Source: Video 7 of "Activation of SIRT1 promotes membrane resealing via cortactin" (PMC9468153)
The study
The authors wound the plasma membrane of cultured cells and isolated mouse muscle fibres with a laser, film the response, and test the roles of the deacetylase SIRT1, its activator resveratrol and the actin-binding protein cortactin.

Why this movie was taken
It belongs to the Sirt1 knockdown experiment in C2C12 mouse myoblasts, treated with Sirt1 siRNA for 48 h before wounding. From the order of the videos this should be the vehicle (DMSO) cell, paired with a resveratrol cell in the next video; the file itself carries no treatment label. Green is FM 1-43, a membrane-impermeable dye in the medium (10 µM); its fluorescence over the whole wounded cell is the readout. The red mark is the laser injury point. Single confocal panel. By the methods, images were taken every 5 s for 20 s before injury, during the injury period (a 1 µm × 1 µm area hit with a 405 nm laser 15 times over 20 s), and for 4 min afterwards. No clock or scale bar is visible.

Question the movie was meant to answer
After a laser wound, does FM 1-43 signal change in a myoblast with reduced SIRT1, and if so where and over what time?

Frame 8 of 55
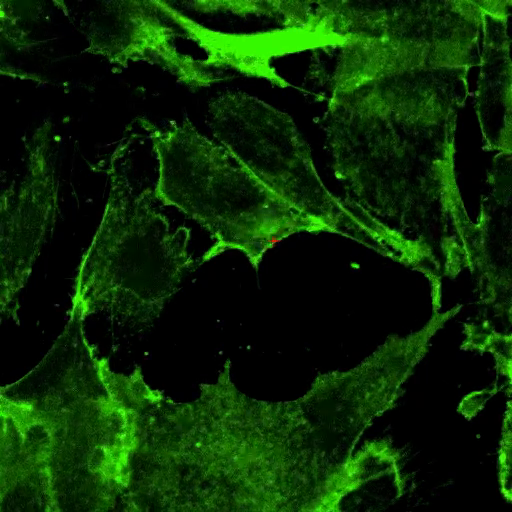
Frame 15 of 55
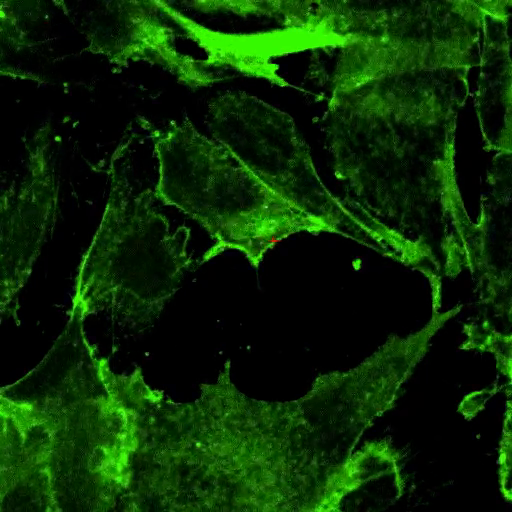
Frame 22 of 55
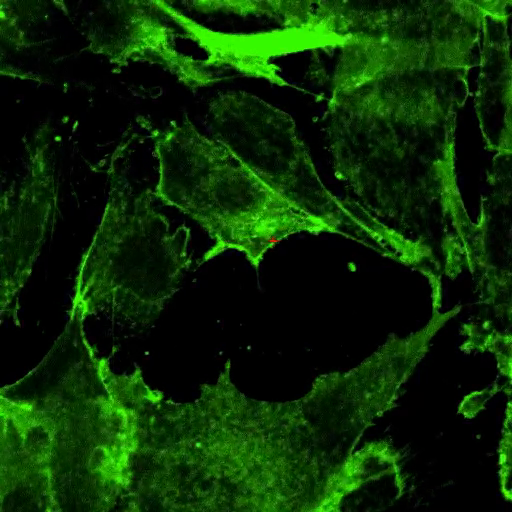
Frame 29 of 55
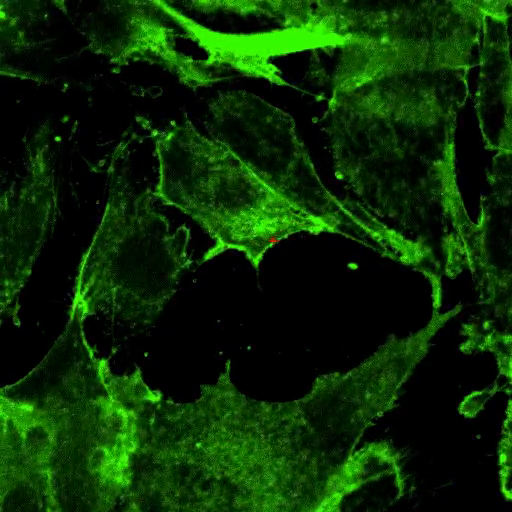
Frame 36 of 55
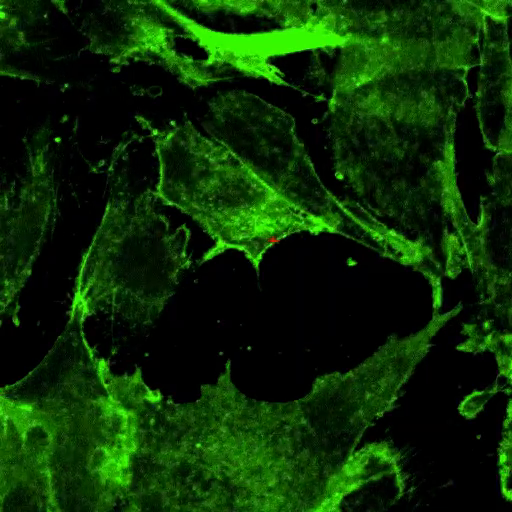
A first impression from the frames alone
Dye loads as a slow front behind a plateaued core, so whole-cell FM signal may report transport as well as resealing. Seen: the wound-side patch is nearly loaded by about frame 15 and then stays almost flat, while the bright zone widens along the edge, around the nucleus and beyond it. The notes put half-rise at about 30 s beside the mark, 105 s near the nucleus and 155-175 s beyond it. Known: FM dye binds membranes reversibly. Inference: binding and release on dense internal membranes would delay distant loading, so whole-cell signal could climb after closure. The flat core also fits a continuing supply through an open hole. This affects how the assay's readout is interpreted in any treatment group.

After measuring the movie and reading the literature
Dye keeps arriving and spreads across wounded cell
After a laser wound, dye signal beside the wound soon levels off while brightening spreads slowly through the rest of the cell, but the cell's total signal still more than doubles, so the spread looks like ordinary diffusion with continuing supply rather than only leftover dye moving inside a sealed cell.

Untested first: nothing here removes dye or adds a second one late, so whether the wound stays open cannot be settled, and no cell known to have closed was available as a control. A cell reported to reseal better (Video 6) also prefers an unending source, so the fit may not report hole state.

A myoblast with reduced SIRT1 was wounded at its edge in FM 1-43, a dye that brightens on membranes. The first reader saw the wound side fill early and level off while brightening crept past the nucleus, and suggested that whole-cell signal may keep climbing after closure because dye inside is still travelling.

The spatial pattern is real. Half-rise is at frame 7 beside the mark, 25-30 around the nucleus and 32-35 beyond it; the innermost ring is flat from about frame 13, and new brightening moves outward. Drift and saturation are small, and four unwounded neighbour regions gain 2-15% against 116% here. Delayed distant brightening recurs in 4 of 4 other movies, an early core plateau in only 2 of 4.

The explanation is half right. Transport does delay distant loading. But dye merely redistributed should leave the total unchanged and drain the core; instead summed gain grows 2.4-fold after frame 15 and the core loses nothing. In a diffusion model shaped to the cell, a core held constant explains 95-99% of ring signal, a declining source about as much, and a source limited to the laser period 62-79%; synthetic cases were recovered correctly. A brief source was worst in 5 of 5 cells. Against this, brief entry plus a uniform cell-wide rise reaches 85-90% here, and in Video 5 it nearly matches the held core, so wound-triggered uptake remains possible.

So signal was probably still being supplied for minutes. That agrees with the paper's 'persistent intracellular entry' and Figure 2c, which uses this cell and plots whole-cell intensity. The cause is inferred: an incompletely closed wound is simplest, with a hidden reservoir or vesicle uptake as rivals. Nothing ties the pattern to SIRT1 loss.

The nearest known work models diffusion through a closing laser hole for calcium; an FM1-43 plateau is ordinarily read as repair. What is left as new is modest: in these cells a held core and a declining source fit about equally well, so curve shape alone may not date closure.

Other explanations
1. Brief entry, then redistribution of already bound dye in a closed cell (the finding's preferred reading). For: arrival delay is diffusion-like. Against: total rises x2.44 and the core stays level; brief source fits worst in 5 of 5 cells. About 10% as main cause.
2. Closed wound with a hidden reservoir (self-quenched or out-of-plane dye at the wound that brightens on reaching new membranes). Fits the constant core and the climb; untested, and one uncalibrated plane cannot exclude it. About 15%.
3. Brief entry plus cell-wide uptake of stained membrane triggered by wounding. For: far puncta in frames 40-55; brief-plus-uniform fit 0.897. Against: unwounded neighbours gain only 2-15%, which rules out ordinary uptake but not wound-triggered uptake; new brightening moves out in order; fit stays below the held core in all 5 variants. About 15% as main cause of the late rise.
4. Clipping, drift, focus or display curve. Saturation and drift are small, neighbours nearly stable, result survives remaps. About 3% here; larger in Video 5.
5. A SIRT1-specific effect. Not supported: delayed spreading is also in Videos 1, 5 and 6, which are not Sirt1 siRNA cells. One cell per condition cannot compare groups.

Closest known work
Nearest: PMC7895973 (opened in passages): 2-D diffusion through a laser hole with closure, for calcium in MCF7 cells; closure about 5-7 s; states repair time has not been consistently defined. Same: separates transport from closure. Differs: calcium, which is pumped out, not membrane-binding FM dye.
PMC9468153 (source, opened in passages): same cell; persistent whole-cell entry reported; no spatial analysis seen.
PMC6594621 (opened in passages): same group and assay, Sirt1 siRNA in C2C12; more FM1-43 intake, whole-cell time courses.
PMC7432481 (opened in passages): FM1-43 in wounded myoblasts; a plateau is read as repair, unabated increase as failure. Supports the ordinary reading.
PMC3362551 (opened in passages): halt of FM1-43 entry in wild-type fibres read as repair.
PMC4942495 (opened in passages): dye-entry kinetics after laser wounding by cell line; not spatial in the passages returned.
What is left as new: applying a ring-by-ring diffusion and mass-balance check to FM 1-43 in wounded myoblasts. I did not find that in 7 searches of open papers, which is a limited search.

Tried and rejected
- Pure redistribution: rejected as main cause.
- Brief entry plus uniform cell-wide rise: fits worse in this cell but not rejected, and not separated in Video 5.
- Video 6 as a closed-wound control: failed, it also prefers an unending source.
- Pixel-map fits on unaveraged maps reached only R2 about 0.53 because membrane texture dominates; ring averages used instead.
- With a tight mask the declining source beats the held core (0.961 v 0.929), so the two are not ranked. In Video 8 the declining source is also better (0.973 v 0.946).
- Beyond about 110 px the signal first dips and stays small; no arrival time claimed there.
- No physical diffusion coefficient quoted: the 60 um bar in Figure 2 implies about 0.41 um per pixel (my estimate), larger than I would expect for the stated 100x objective.

